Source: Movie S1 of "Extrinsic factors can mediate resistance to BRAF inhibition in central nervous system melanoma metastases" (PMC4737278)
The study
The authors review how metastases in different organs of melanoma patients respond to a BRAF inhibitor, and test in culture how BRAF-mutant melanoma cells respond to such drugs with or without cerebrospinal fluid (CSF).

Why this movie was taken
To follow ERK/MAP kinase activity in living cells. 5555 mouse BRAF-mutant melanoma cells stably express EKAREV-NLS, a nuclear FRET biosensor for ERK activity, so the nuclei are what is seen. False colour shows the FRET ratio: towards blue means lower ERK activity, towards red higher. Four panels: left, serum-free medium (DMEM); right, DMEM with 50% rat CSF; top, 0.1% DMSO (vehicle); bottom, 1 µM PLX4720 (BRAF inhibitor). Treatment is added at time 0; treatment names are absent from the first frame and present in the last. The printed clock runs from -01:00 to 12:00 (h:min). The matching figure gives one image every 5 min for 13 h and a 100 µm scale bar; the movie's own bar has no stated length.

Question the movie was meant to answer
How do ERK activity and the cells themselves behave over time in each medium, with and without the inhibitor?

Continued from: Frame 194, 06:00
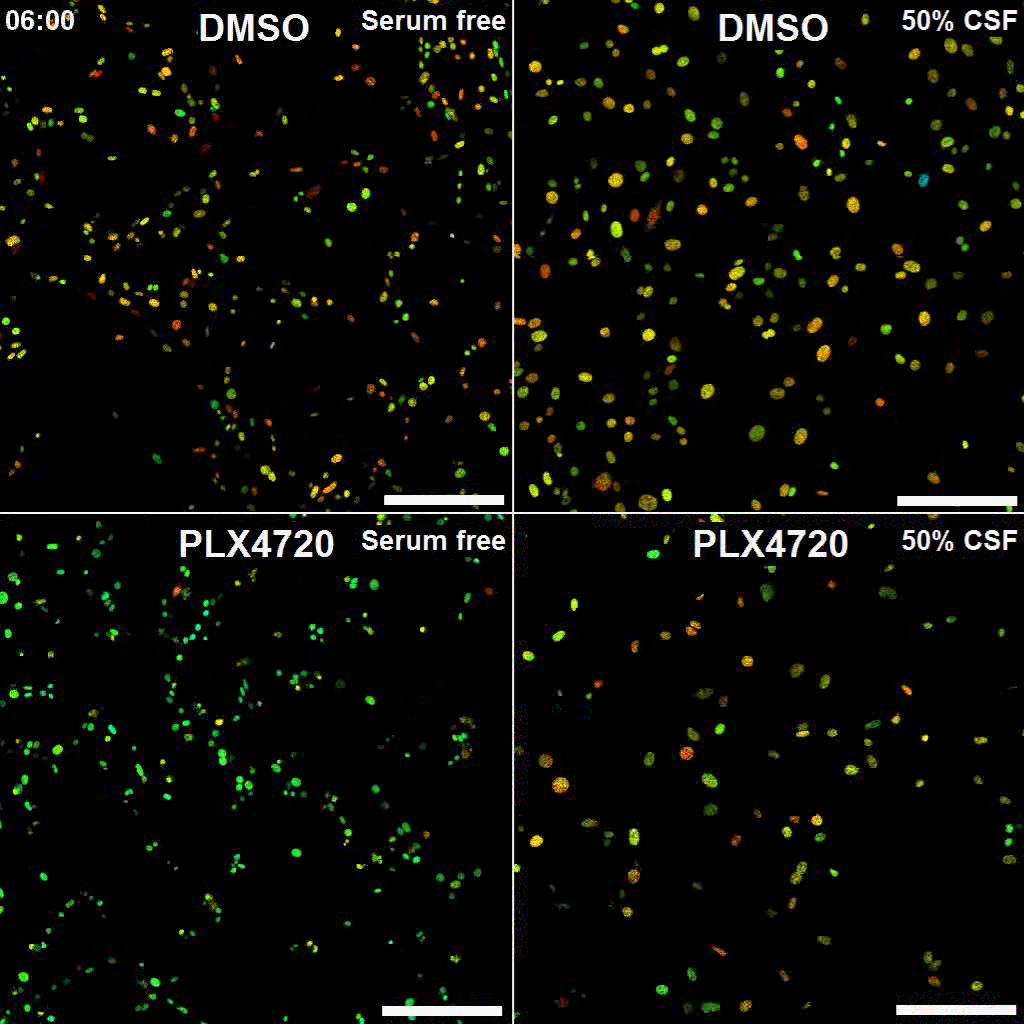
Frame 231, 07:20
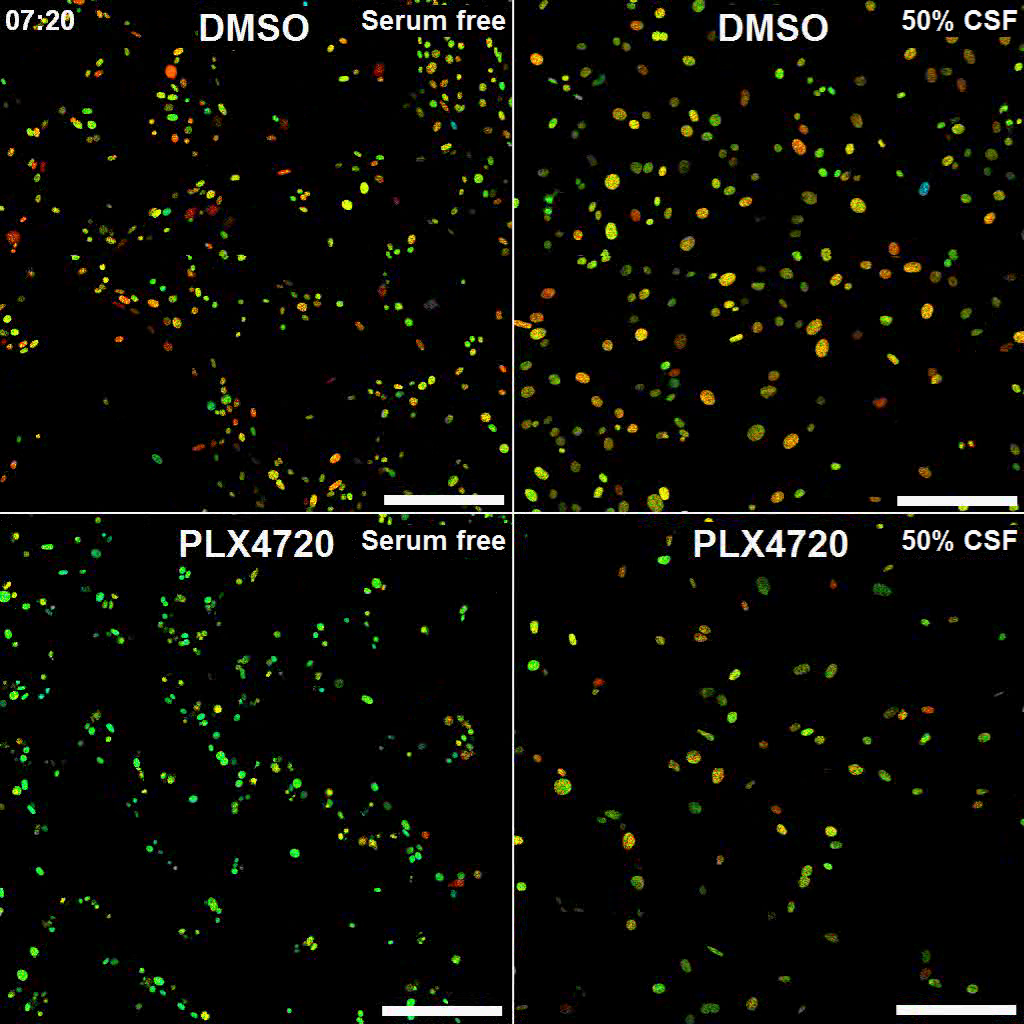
Mitotic entry and exit now follow a readable order in the CSF vehicle cells. Two cells with spread, high-reading sensor at 06:00 turn low, one by 06:25 and the other by 06:40, and each is a pair of compact nuclei by about 06:55. This supports high CDK1 activity after envelope breakdown, followed by its loss at exit and re-import of sensor into daughters. Another high CSF cell becomes low and two-lobed by 07:10, and new high, spread signals appear in serum-free vehicle cells, so cells in both media keep cycling.

Under PLX4720, CSF-supported cells stay intermediate to high through 07:05, and one divides: high and diffuse from 06:25, low by 06:45, two nuclei by 07:00. Many, including the large one, read lower by 07:20; so synchronous a step could be focus as well as feedback, so it needs to persist.

Serum-free inhibited cells remain mostly low. A few divide there too, and another turns high and spread at 07:10, but one irregular high cell shrinks and disappears after more than an hour and clusters of small bodies are now widespread. Division therefore continues alongside loss that is probably apoptotic.

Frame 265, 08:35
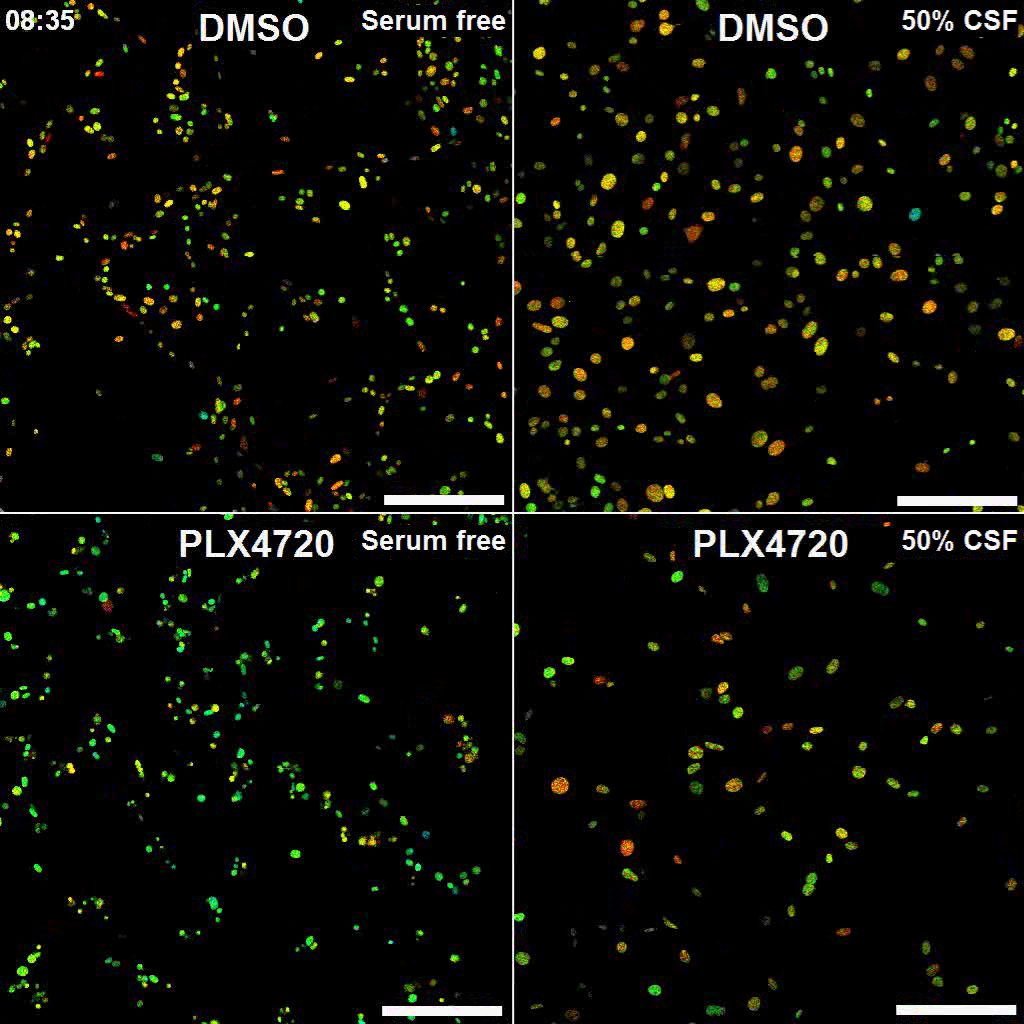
CSF-supported cells keep their rebuilt ERK output more than eight hours into PLX4720. The two largest nuclei, mottled and lower at 07:20, turn clearly high from about 08:00 and stay so, so that dip was brief. Many of their neighbours remain low to intermediate, so the recovery varies from cell to cell, perhaps with receptor or RAF levels. These cells also continue to reposition.

In serum-free medium the block holds: most nuclei stay at low ratios. The spread, high cell of 07:20 near the inner edge turns low and two-lobed by about 07:40 and leaves a small pair, so it divided; a second cell is high from 07:40 to about 08:05 and follows the same course. Losses continue beside them: a pair of large, intact nuclei disappears between 08:10 and 08:20, leaving small bodies nearby, and nucleus-sized bodies are now about 30% fewer than at treatment, divisions included.

Without drug, the low, two-lobed CSF cell of 07:20 becomes two small nuclei whose ratios recover by 07:45. Another CSF nucleus becomes a high, angular spread between 08:20 and 08:35, probably entering mitosis. The CSF vehicle field dims together and recovers, consistent with focus.

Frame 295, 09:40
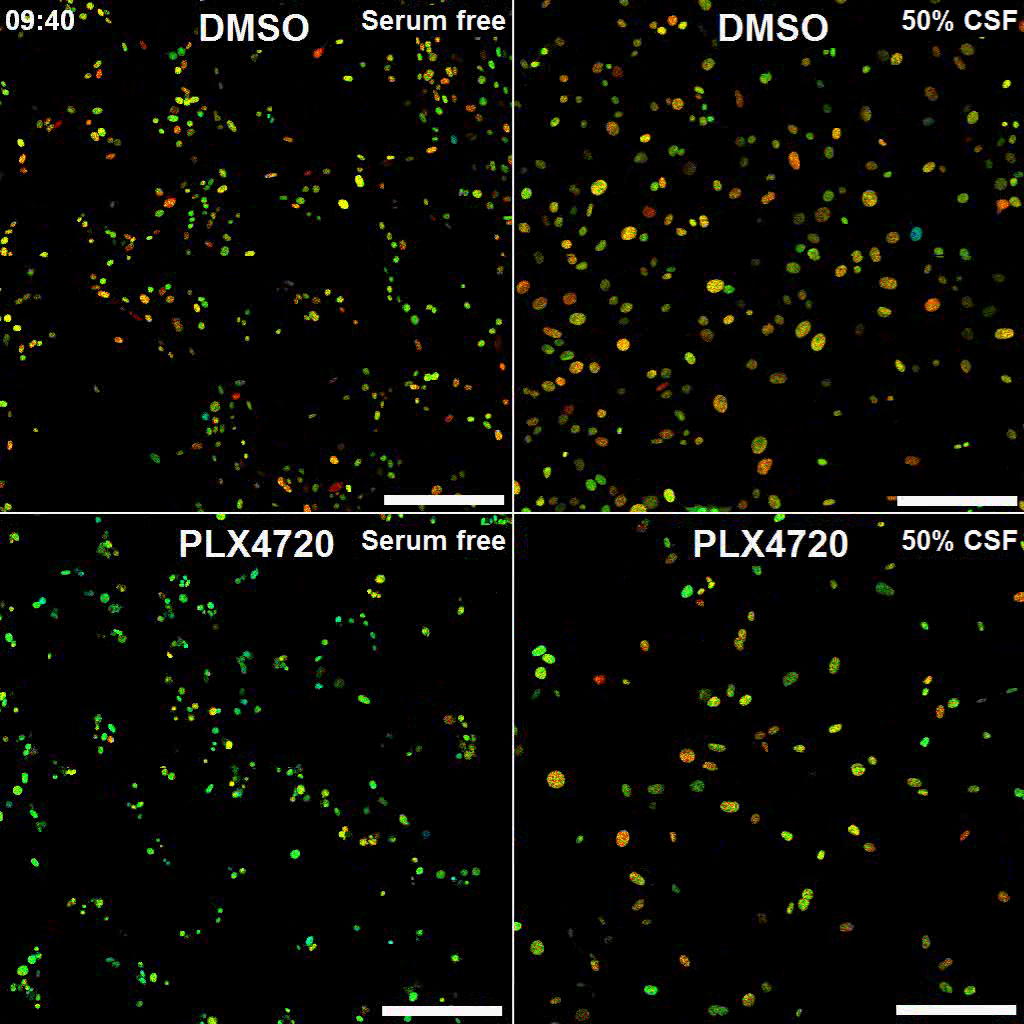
CSF-supported cells sustain their rebuilt ERK output under PLX4720 while the serum-free block holds, now beyond nine and a half hours. The two largest inhibited CSF nuclei stay mostly high, one beginning to ease, and others remain low to intermediate, so the rescue is durable but uneven. These cells also remain motile: one low-ratio cell crawls in from the field's edge and joins two low neighbours, so movement does not require high ERK output in every cell. Another cell entering from the edge divides under the inhibitor: it is low and lobed at 09:00 to 09:05, then two adjacent nuclei by 09:20 whose ratios recover.

Serum-free inhibited cells stay mostly low. A large nucleus that was round and intact until 09:00 breaks into a granular cluster by 09:20, as in apoptotic fragmentation, while one cell nearby still divides, high at 09:00 and two small low nuclei by 09:25.

Without drug, a CSF cell at the lower edge spreads high-reading sensor at 09:05–09:15, then reads low while still spread by 09:30, again fitting entry and then CDK1 loss at exit. The earlier angular CSF cell turns low at 08:50 and separates into two bodies by 09:00, consistent with daughters.

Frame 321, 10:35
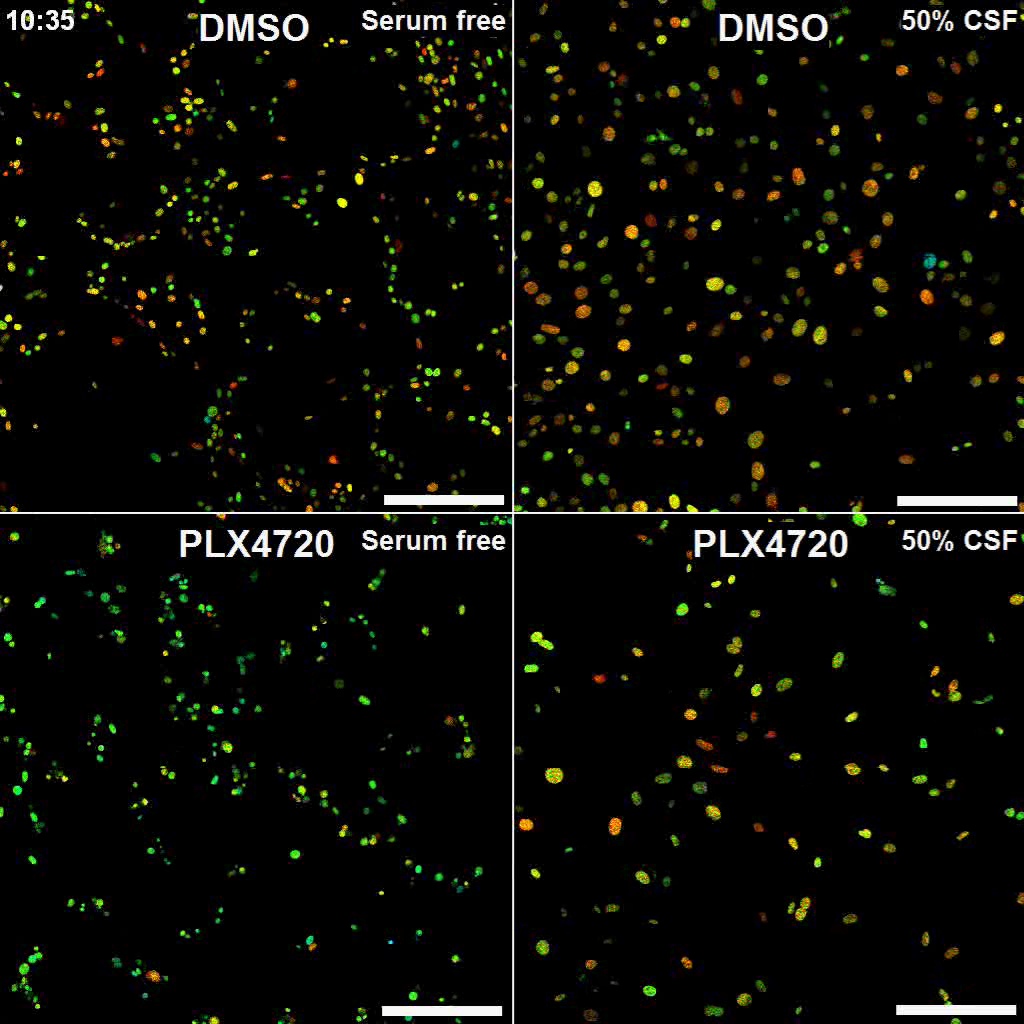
CSF-supported cells continue to signal and move under PLX4720. Most keep intermediate-to-high ratios; one of the two largest nuclei eases while the other stays high, suggesting that ERK output fluctuates around the rescued level. A small pair of nuclei, the daughters that appeared by 09:20, moves slowly apart. Near the inner right of this field several cells crawl into contact around 10:10–10:20 and then separate again, so their briefly joined, angular outline is motility rather than mitosis. Two of the three clustered low-ratio cells also move away from the third, and read higher as they do.

In serum-free medium the block persists: most cells remain low, their nucleus-sized bodies still dwindling. One nucleus that was compact at 09:40 enlarges and turns high at 10:35, probably entering mitosis.

Without drug, one CSF cell newly spreads high-reading sensor and another spreads low-reading sensor, suggesting mitotic entry and exit. The very low CSF cell travels without its ratio rising, so its state is durable and compatible with motility.

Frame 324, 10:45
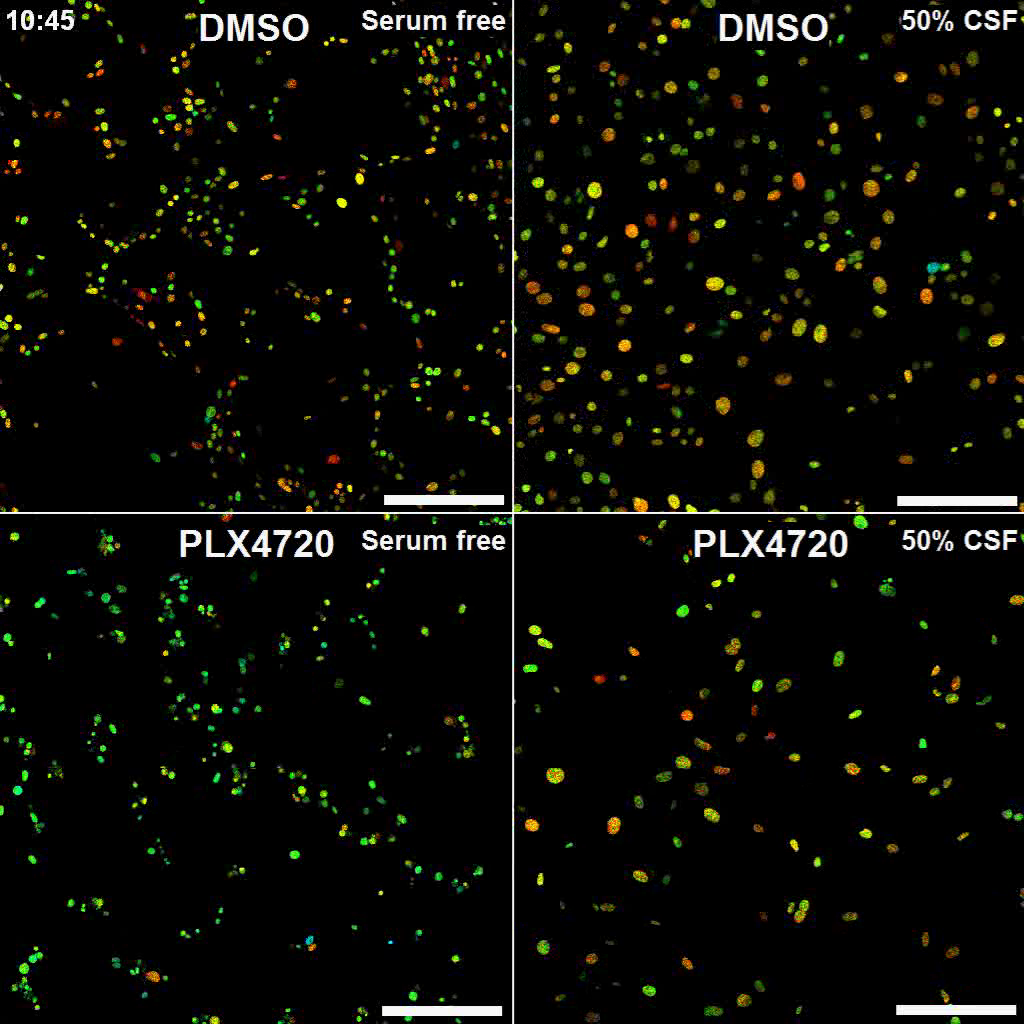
CSF-supported vehicle cells are probably moving through mitosis in quick steps. The cell that held spread, high-reading sensor at 10:35 is replaced at the same place by low, spread or fragmented signal ten minutes later, consistent with CDK1 loss and phosphatase action at exit. Where sensor was low and spread, small compact nuclei now sit close together, as expected if re-forming daughters import it again. Another low, diffuse signal and a new high, irregular one suggest further exit and entry. The field was unreadable at 10:40, so the order within each step is unseen and daughters cannot be tracked.

A serum-free vehicle cell also newly spreads high-reading sensor, probably entering mitosis, so CSF is not required for division.

Under PLX4720, ERK output is essentially unchanged: mostly intermediate to high in CSF, and mostly low in serum-free medium, where the isolated high nucleus persists. The very low CSF vehicle cell keeps its state and moves slightly.

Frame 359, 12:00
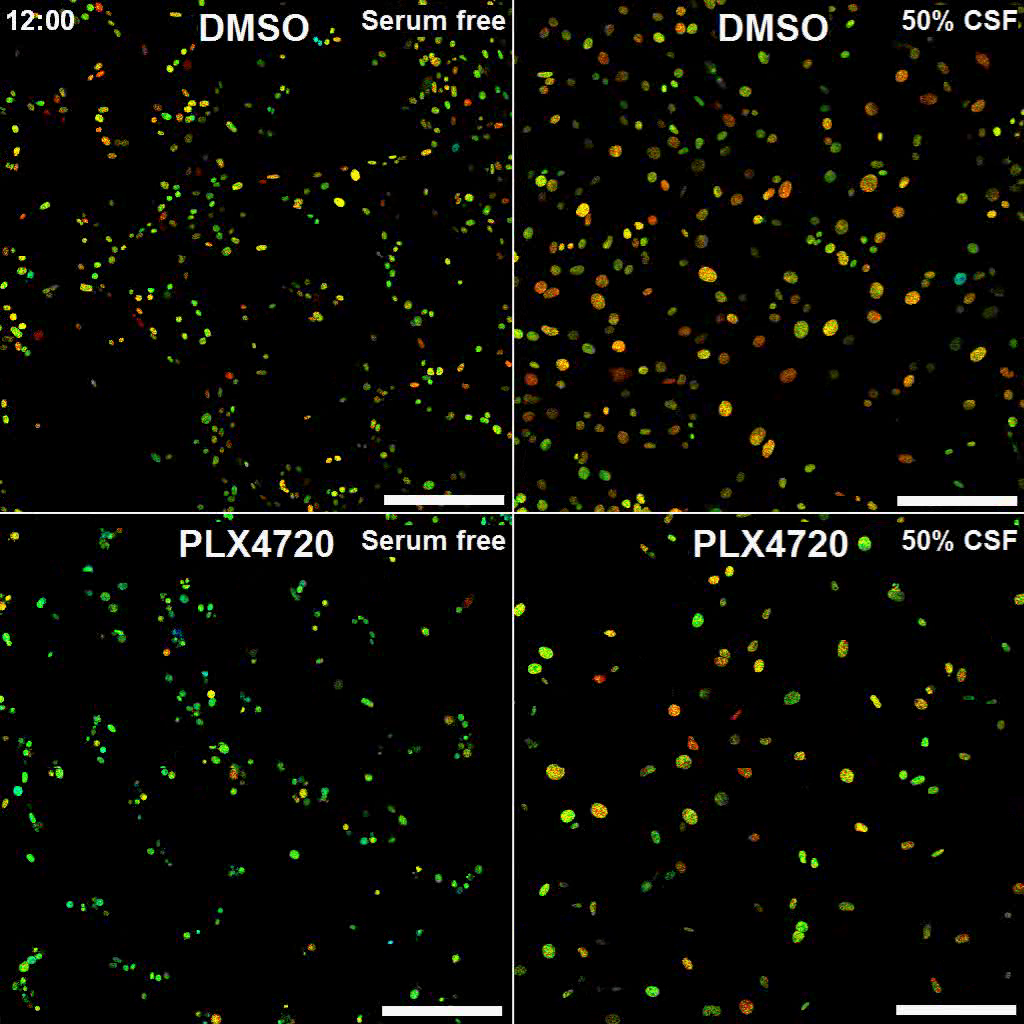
CSF-supported cells end twelve hours of PLX4720 still signalling, and at least one is dividing. A large nucleus that was intermediate to high spreads high-reading sensor by 11:20, stays high until about 11:50, and is low at 11:55 and 12:00, as expected for CDK1 loss and daughter re-formation. Other cells keep moving, with mixed, mostly intermediate-to-high ratios; one small cell has stayed very high since about 04:20.

A CSF vehicle cell shows the same sequence more completely: high and spread by 10:55, low and spread by 11:20, then two small adjacent nuclei whose ratios recover by about 11:40. The very low CSF cell never switches on.

In serum-free inhibitor, most cells stay near the floor. The nucleus that turned high at 10:35 is low by 11:10 and becomes two small nuclei, so even eleven hours of block does not stop every cell from dividing. Despite such divisions, only about 115 nucleus-sized bodies remain of about 190 at treatment, many of them granular or clustered, while the other three fields hold more than at the start. Loss of ERK output therefore probably costs these cells survival, and CSF, which supports partial, uneven output perhaps through receptors, RAS and CRAF, protects them; this reporter cannot identify the route.

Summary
Mutant BRAF drives MEK and ERK, phosphatases oppose them, and each nucleus reports the balance. Before treatment all four populations signal, unevenly. Within five minutes of PLX4720, serum-free cells fall to a low floor, showing that ERK needs continuous BRAF input. CSF-treated cells fall less than half as far, climb again from about 00:25, and by about 01:55 most are back near their own baseline, where they stay, with wide variation, through 12:00. Vehicle cells in both media keep signalling and drift upward by a similar amount over the first hours; those in CSF rise a little further later.

Cells divide in every condition. They turn high and diffuse for about half an hour, then low, then become two nuclei. Roughly twenty do so in serum-free inhibitor, the last after 11:00. Their high phase arises while ERK is blocked, so it probably reports CDK1, which phosphorylates early EKAR-type sensors (PMC12616953).

The serum-free inhibited field nevertheless loses cells. Its nucleus-sized bodies fall from about 190 at treatment to about 160 by 04:35 and 115 by 12:00, as intact nuclei break into granular clusters, probably by apoptosis. The other fields gain: about 78 to 85 in inhibited CSF, 172 to 217 in serum-free vehicle and 155 to 221 in CSF vehicle.

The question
The movie answers the ERK part clearly. The share of nuclei reading intermediate or higher falls from about 75% to 4% in serum-free medium within five minutes, and rises late to about a quarter, partly among fragmenting bodies. In CSF it falls from 88% to about 27% at 00:20 and returns to 66% by 01:55 and 70–80% later. Both vehicle populations stay active.

It answers the fate part in outline. Serum-free inhibited cells keep dividing if already committed but are lost overall, while CSF protects them. There is no death marker, detachment and clustering affect the counts, starting densities differ, cells enter and leave the fields, and only one field per condition is shown. The responsible CSF factors cannot be identified.

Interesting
1. CSF seems to act in two phases: residual ERK activity is present at 00:05–00:20, and more returns between about 00:25 and 01:55. Pre-existing receptor–RAS–CRAF input might explain the first, and loss of negative feedback the second. I am fairly sure of the timing but not of the mechanism. Test by adding pan-RAF, MEK or receptor inhibitors at different times and blotting phospho-CRAF, phospho-ERK and DUSP6.

2. Serum-free cells enter mitosis for over eleven hours with ERK near its floor. They may have passed their G1 commitment point before the drug arrived. The divisions are clear; the reason is a guess. Test by combining a cell-cycle reporter with a CDK-insensitive ERK sensor, and asking whether the cells that fragment are new daughters or had not divided.

3. Individual states can be very stable. One CSF vehicle cell stays very low from -01:00 to 12:00 yet migrates, and one inhibited CSF cell stays very high from about 04:20 to the end. They could be cells with unusual signalling, or carry a faulty sensor. Their persistence is clear; its meaning is uncertain. Test by staining tracked cells for phospho-ERK and Ki67, and stimulating or inhibiting them acutely.

